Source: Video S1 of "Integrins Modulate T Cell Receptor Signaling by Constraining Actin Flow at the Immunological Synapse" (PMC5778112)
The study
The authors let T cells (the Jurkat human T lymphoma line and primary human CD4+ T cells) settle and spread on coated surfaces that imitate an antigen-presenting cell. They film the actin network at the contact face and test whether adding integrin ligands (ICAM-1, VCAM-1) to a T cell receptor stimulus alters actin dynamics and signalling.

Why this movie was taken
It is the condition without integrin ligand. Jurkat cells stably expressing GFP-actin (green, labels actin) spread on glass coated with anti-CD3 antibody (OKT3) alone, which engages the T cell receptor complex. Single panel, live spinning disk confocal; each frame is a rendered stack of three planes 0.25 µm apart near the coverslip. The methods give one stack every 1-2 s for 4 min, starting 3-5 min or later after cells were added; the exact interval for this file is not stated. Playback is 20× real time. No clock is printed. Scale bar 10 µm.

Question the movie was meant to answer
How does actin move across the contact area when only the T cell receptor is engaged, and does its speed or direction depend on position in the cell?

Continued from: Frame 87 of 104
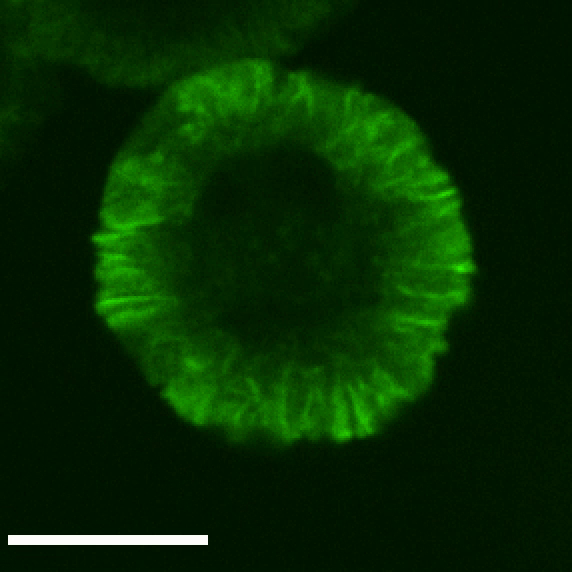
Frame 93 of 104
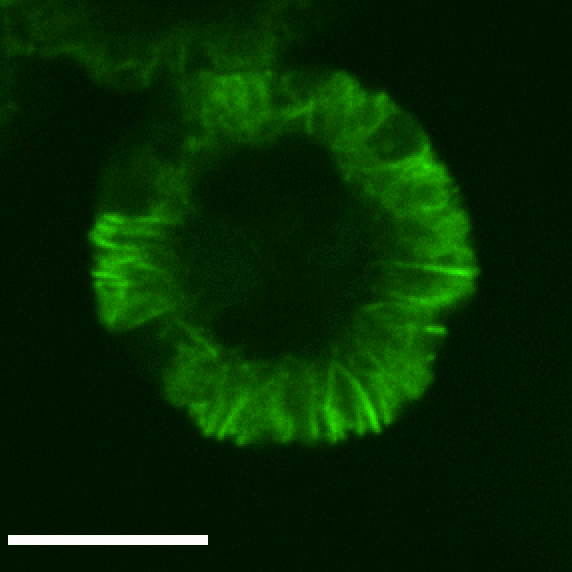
The ring appears to empty quickly on the flank beside the sector facing the neighbour, but inward flow cannot be the main reason. GFP-actin there falls by half across nearly the whole outer 2 µm within one or two stacks, leaving haze at the old outline and a thin band along an inner border that stays put. The ring still flows at only about 0.14 µm per stack. A second flank well away from it dims in the same stacks, just as bundles sharpen elsewhere and the central foci vanish. The likeliest explanation is a shift of focus that leaves a flat, thin edge below the imaged planes while raised folds remain visible; edge lifting or rapid disassembly could add to it. A lapse in assembly cannot be told apart from these here.

In the sector facing the neighbour, a branched bundle shifts inward by roughly 1 µm, near the usual flow rate, and the dense patch draws back about 0.6 µm, reversing its recent advance. Across the cell, a small hole opens between marginal bundles while two others form an inward-pointing V, so remodelling remains locally controlled.

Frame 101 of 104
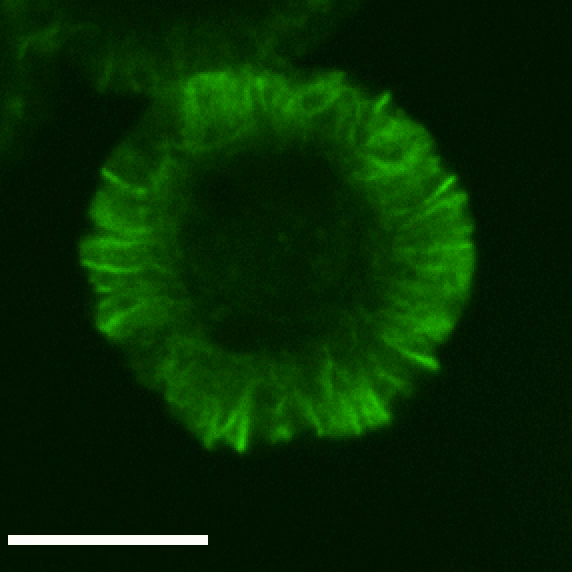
The cell's ring first fades further, then appears almost completely refilled. Through most of the interval, the sector facing the neighbour thins along with its flank. GFP-actin there is reduced to a thin band on the inner border, with a few short spikes and foci stranded in the gap. Continued inward flow of about 0.11-0.13 µm per stack in the visible ring could draw such a band inward, but the central foci stay hidden, so flat actin may still lie outside the imaged planes.

Then, over two steps and mostly in one, meshwork fills these gaps, the small marginal hole becomes a loop, the inward-pointing V disappears and many bundles change. One flank also protrudes by about 0.6 µm. Central foci return at once, so the focus moves back toward the contact layer. Some bundles, including a pair of converging spikes at the margin, keep their places through the step, while others differ too much for focus alone, so a few stacks may also be missing. Filling up to 3 µm at this point says little about assembly speed, and the return of actin need not mean that branching had stopped. Steps before this one show steady flow, so the stacks up to here are probably evenly spaced.

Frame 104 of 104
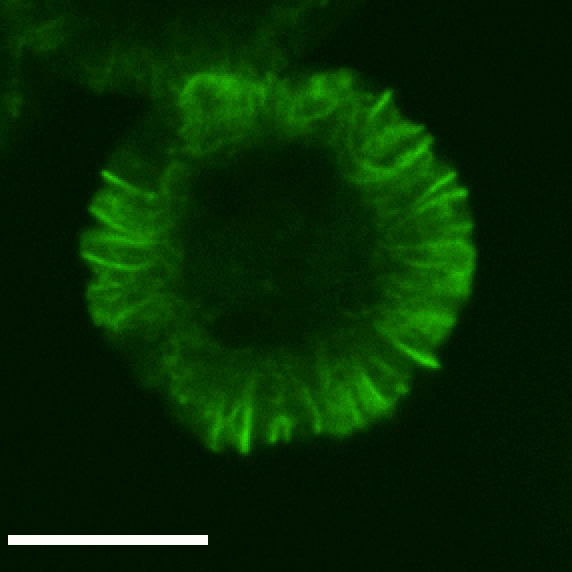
The cell ends the recording still turning over its actin ring, with its outline nearly fixed and no polarized front. On the margin opposite the neighbouring cell, one bundle shifts centrally by about 0.6 µm while GFP-actin meshwork stays outside it; close by, a marginal patch opens into a small arch whose apex extends inward by about 0.4 µm as its feet stay near the edge. Assembly at the rim with older network carried inward would explain both, and the ring as a whole again moves inward by about 0.12-0.14 µm per stack. A strong bundle beside them keeps its outer tip in place, perhaps through balanced growth and flow. The refilled meshwork facing the neighbour largely persists, with a rounded loop in it.

Bundles sharpen while central foci fade, again probably focus, and two flanks dim with them. Overall, T cell receptor engagement alone sustains inward flow all around the ring, fastest in its outer part and slower toward its inner border, while the foci in the centre hardly move. Relative speeds are therefore clear, but speeds per second still depend on the unstated 1-2 s interval.

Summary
On anti-CD3 alone, the Jurkat T cell sustains a ring of GFP-actin, about 4 µm wide, that flows toward an actin-poor centre throughout the movie. Other work attributes such flow to Arp2/3 branching and formin assembly at the edge plus myosin II, with polymerization dominant in Jurkat cells (PMC6898998); none of these proteins is labelled here.

Local patches and bundles form at the margin and move inward from the first frames. The sector facing the neighbour dims by frames 26-30 and refills by 35. Faint arcs and foci appear centrally at frame 45. Sectors dim and refill in frames 50-101, and two flanks are actin-poor at the end. Ring signal falls by about half over the movie, probably largely bleaching.

The contact holds its size until about frame 45, then widens from about 18.5 to 20 µm without a polarized front. At 1-2 s per stack the movie covers about 2-3.5 min, plus any stacks missing near frame 100.

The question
Direction is clear: flow is centripetal all around the cell. In the outer ring it carries actin about 0.15 µm per stack, or 0.08-0.15 µm/s. Bundles with fixed tips fit renewal at the edge; some drift sideways.

Speed depends on position. It falls to about 0.07 µm per stack at the inner border (about 0.12 if fixed features are removed), and central foci do not move measurably (frames 42-48, 57-69). A similar decline to near zero was reported in Jurkat cells (PMC4956410). The foci may not report network flow, so the centre is the less certain part. A companion control cell on anti-CD3 alone flows at up to 0.12-0.13 µm per frame in its outer ring; one on added VCAM-1 reaches only about 0.035. If frame intervals match, integrin engagement slows flow, but these are single cells.

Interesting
First, sectors repeatedly lose and regain actin (frames 22-35, 48-57, 66-88, 89-100) while haze marks the old edge. Most episodes coincide with focus changes, and two sectors emptied together at frames 90-92 far faster than flow, so lifting or defocus of a thin edge probably explains much of this. One lapse (frames 71-79) drained at flow speed and is probably a real pause in assembly. Film actin with a membrane marker and WAVE2 in TIRF with locked focus, then inhibit Arp2/3 with CK-666.

Second, the inner border stays near the same place while network flows toward it. It could be a disassembly zone or where network passes into arcs at another height. Confidence is moderate for the border and low for either explanation. Photoactivate actin in the ring and follow it in three dimensions, with and without cofilin depletion.

Third, bundles hook or kink at this border (frames 41, 83-87), where flow slows. Slowing could buckle them, or myosin arcs could deflect them. Confidence is low because focus varies. Co-image myosin II, and test photostable para-nitroblebbistatin.

